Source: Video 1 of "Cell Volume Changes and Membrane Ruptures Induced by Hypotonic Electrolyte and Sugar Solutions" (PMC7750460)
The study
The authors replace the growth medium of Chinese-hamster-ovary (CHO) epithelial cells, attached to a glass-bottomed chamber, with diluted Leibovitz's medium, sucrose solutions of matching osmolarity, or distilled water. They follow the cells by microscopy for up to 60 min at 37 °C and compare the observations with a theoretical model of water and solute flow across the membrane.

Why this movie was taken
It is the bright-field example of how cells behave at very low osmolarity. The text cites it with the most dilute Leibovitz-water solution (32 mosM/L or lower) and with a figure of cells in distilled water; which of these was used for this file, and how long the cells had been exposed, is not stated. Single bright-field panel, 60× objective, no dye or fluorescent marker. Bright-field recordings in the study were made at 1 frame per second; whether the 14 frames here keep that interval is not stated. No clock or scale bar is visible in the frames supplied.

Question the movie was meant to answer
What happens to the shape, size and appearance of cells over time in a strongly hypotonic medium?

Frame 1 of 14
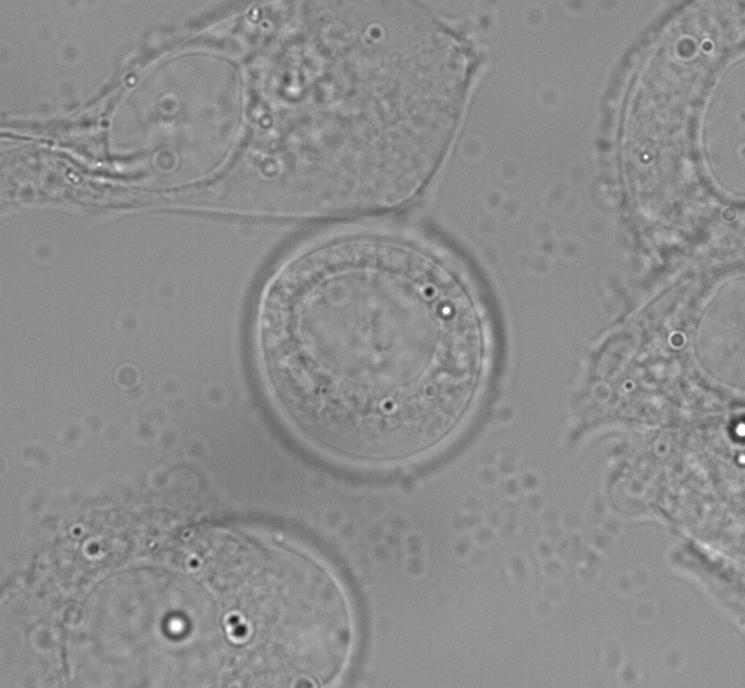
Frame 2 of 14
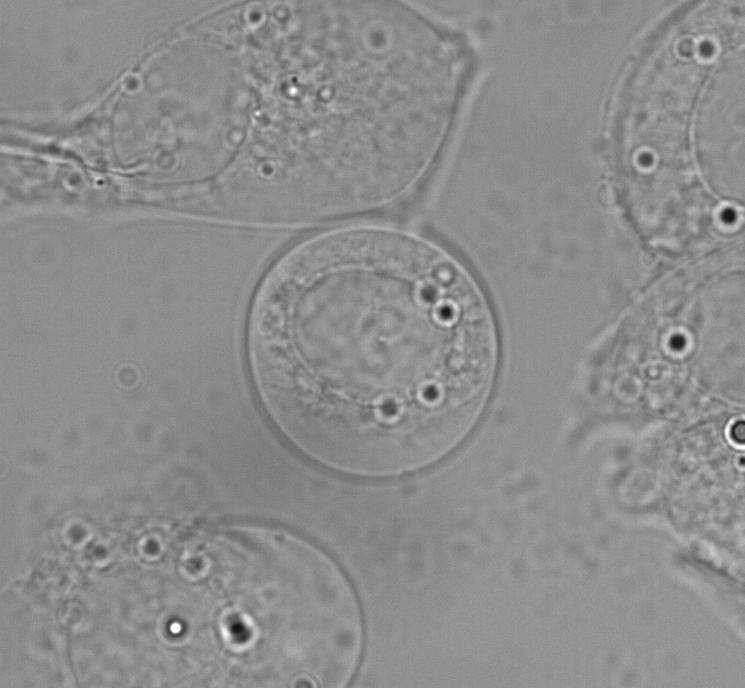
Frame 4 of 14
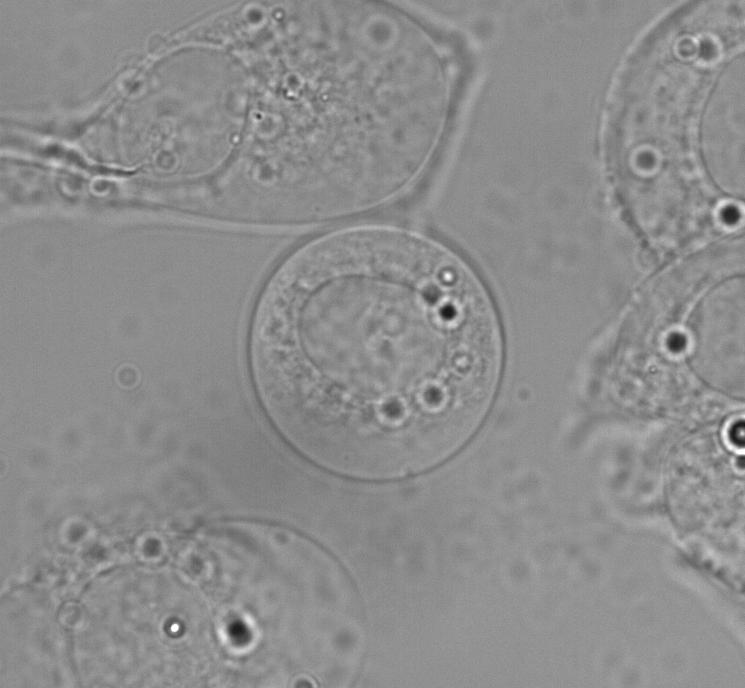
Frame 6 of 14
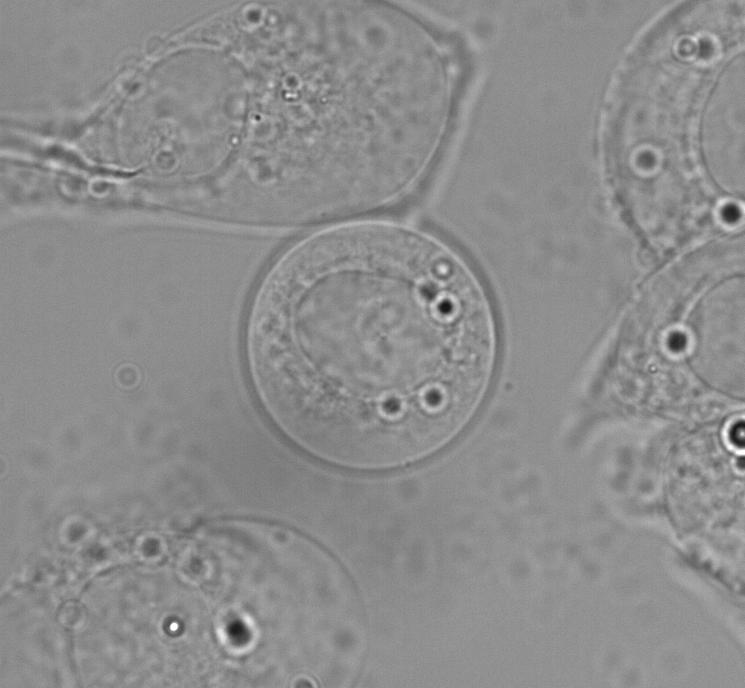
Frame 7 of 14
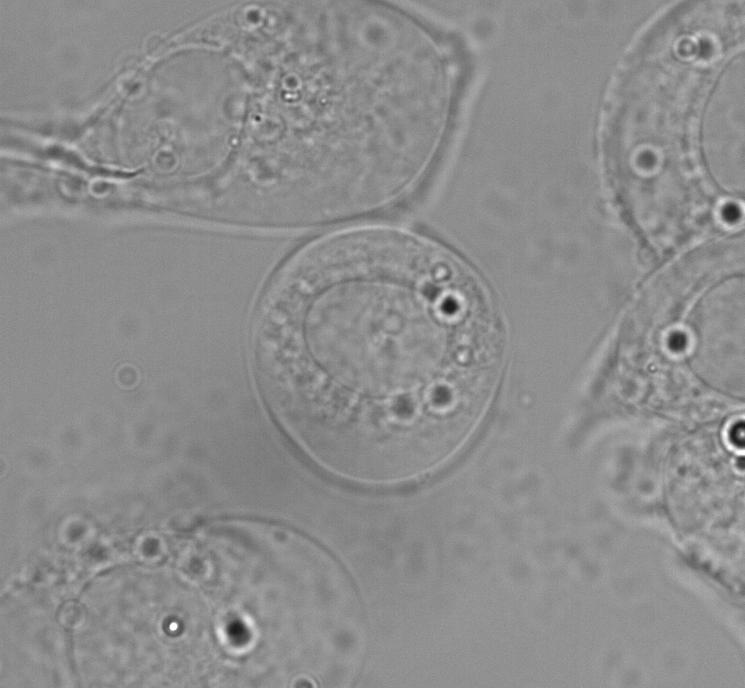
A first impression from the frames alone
The lobe emerges where the cell was already organelle-poor, so internal polarity may predict where the envelope yields. Seen: in frames 1-6, while the outline is still nearly circular, the clear crescent lies on one side only. At frame 7 that same side bulges, and by frames 8-9 it is a necked lobe with no nucleus or granules. The lower cell's dome is also granule-poor. Inference: before failure, the crescent may already be a region without a cytoskeleton or ER cage, or where membrane has parted from cortex, so pressure is resisted least there. Swelling would then reveal an existing mechanical asymmetry rather than break a uniform shell at a random point. A spherical pump-leak or tension model would not predict the site.

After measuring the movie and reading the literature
Clear side of swollen cell becomes a lobe
In one hamster cell swollen in very dilute fluid, the side that already lacked organelles became a lobe when the round shape failed, probably because that side was a membrane blister from before, but the movie cannot show that it predicts where cells give way.

What cannot be tested comes first. The idea that internal polarity predicts where the envelope yields needs many cells, labelled cortex and a view of how the clear side arose. The movie offers one scorable cell, Video 2 cannot show organelles before the leak, and the lower cell's dome never fails in view. The prediction is therefore untested.

The observation itself holds, in 1 of 1 cells. While the outline is still a circle (0.995-0.999), the lower margin has granularity 1.3-1.6 against about 3-5.7 over most of the rim. From frame 6 to 7 that margin jumps from 150-155 to 167 px below the nucleus, then to 172-174, and becomes a necked lobe. The background is still. The match is approximate: the lobe centres near 90°, while the vector-mean clear angle is 128-139°. A chance match of about one in four cannot be excluded.

I think the crescent is already a large osmotic bleb, hidden while tension keeps the cell round and revealed when a leak lowers it. The authors describe merged blebs with membrane freed from the cytoskeleton, picture clear-sided cell-vesicles, and caption this file as leakage. In nystatin-swollen CHO cells the same group saw no actin at the borders of large blebs. On this view crescent and lobe are one structure and nothing is forecast. Several results sit awkwardly with it: the lobe gains about 20 px, so fluid enters it; projected area rises about 8% in frame 7 rather than falling; debris is detected one frame after the shape changes. I give it about 65%.

I withdraw a stronger point from my first version, that the leak lay on the opposite, granule-rich flank. With equal sectors and a pre-event baseline, debris rises most at 0° (1 to 15 spots from frame 7 to 9) but also at 30-90°, including beside the lobe (0 to 7 at 90°). The leak site is not resolved, and in Figure 3 the authors mark the pore at the clear lobe. Leak position can neither support nor refute the first reader.

The principle that internal asymmetry biases blebbing is already shown with vimentin in HT1080 cells, and the bleb-to-vesicle-to-rupture sequence in CHO cells. What is left is a measured match in one cell: real, modest and probably ordinary.

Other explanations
1. Pre-existing cytoskeletal polarity in an unblebbed cell sets the site (first reader). For: same side, 1 of 1; real outward bulge; known with vimentin in another cell type. Against: no cortex data; a crescent already visible in frame 1 is equally a finished bleb. About 20%. The two share 'little cortex under the crescent'.
2. Contraction of the organelle-rich body pushes fluid into the lobe. For: contents move mostly downward in frames 6-8 (median dy +3 to +6.5 px, except the right flank at -1 for 6-7 and the left at +1 for 7-8). Against: no actin label; 6-7 flow is noisy. About 15%, and it may act together with the best reading.
3. Chance. The clear zone spans about a quarter to a third of the rim (inference), so one match has a chance of roughly one in four. Not excluded at n = 1. This is a limit on all readings, not an extra share.
4. Artefact. Frame 1-2 has a focus change; frame 6-7 does not shift the background. Under 3%.
Leak site, a separate question: right flank, lower-right neck (near 25°) or lobe edge cannot be told apart, since debris rises at 0-90° and may be carried by flow; rim motion may add spots at 60-90°.

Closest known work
Nearest opened: PMC5082891, same group and cell type: blebs merge into a single bleb, large blebs lack border actin, slow rupture with leakage. Differs: nystatin as trigger; no angles found in passages read.
PMC10778383 (opened): in HT1080 cells pre-existing vimentin distribution predicts the blebbing edge, with label and quantification. Differs: Arp2/3 inhibition, no lysis.
PMC7750460 (source, opened): clear-sided cell-vesicles and lobed rupture pictured, not measured.
Abstract only: PMC5532237 (geometry predicts bleb sites, Dictyostelium), PMC5709380 (weakened cortex and pressure model), PMC4255193 (membrane-cortex adhesion and osmotic blebbing).
Left as new: a measured match of clear side and later lobe in one lysing CHO cell.

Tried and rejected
- My earlier claim that debris sits only at 0-20° and that the leak is on the granule-rich flank: withdrawn after a check, which found debris at 0-90°.
- Earlier downward debris sector: nearly empty of pixels (58 px), so its low count meant nothing.
- Automatic contour in frames 7-14: missed the right edge; replaced by a hand-guided one.
- Volume by revolution: height unknown; unused.
- Crescent depth by texture: constant 9 px from rim contamination; unused.
- Rim darkness as leakage sign: -18 to -15, but the upper neighbour fell too.
- Visible pore: none seen.

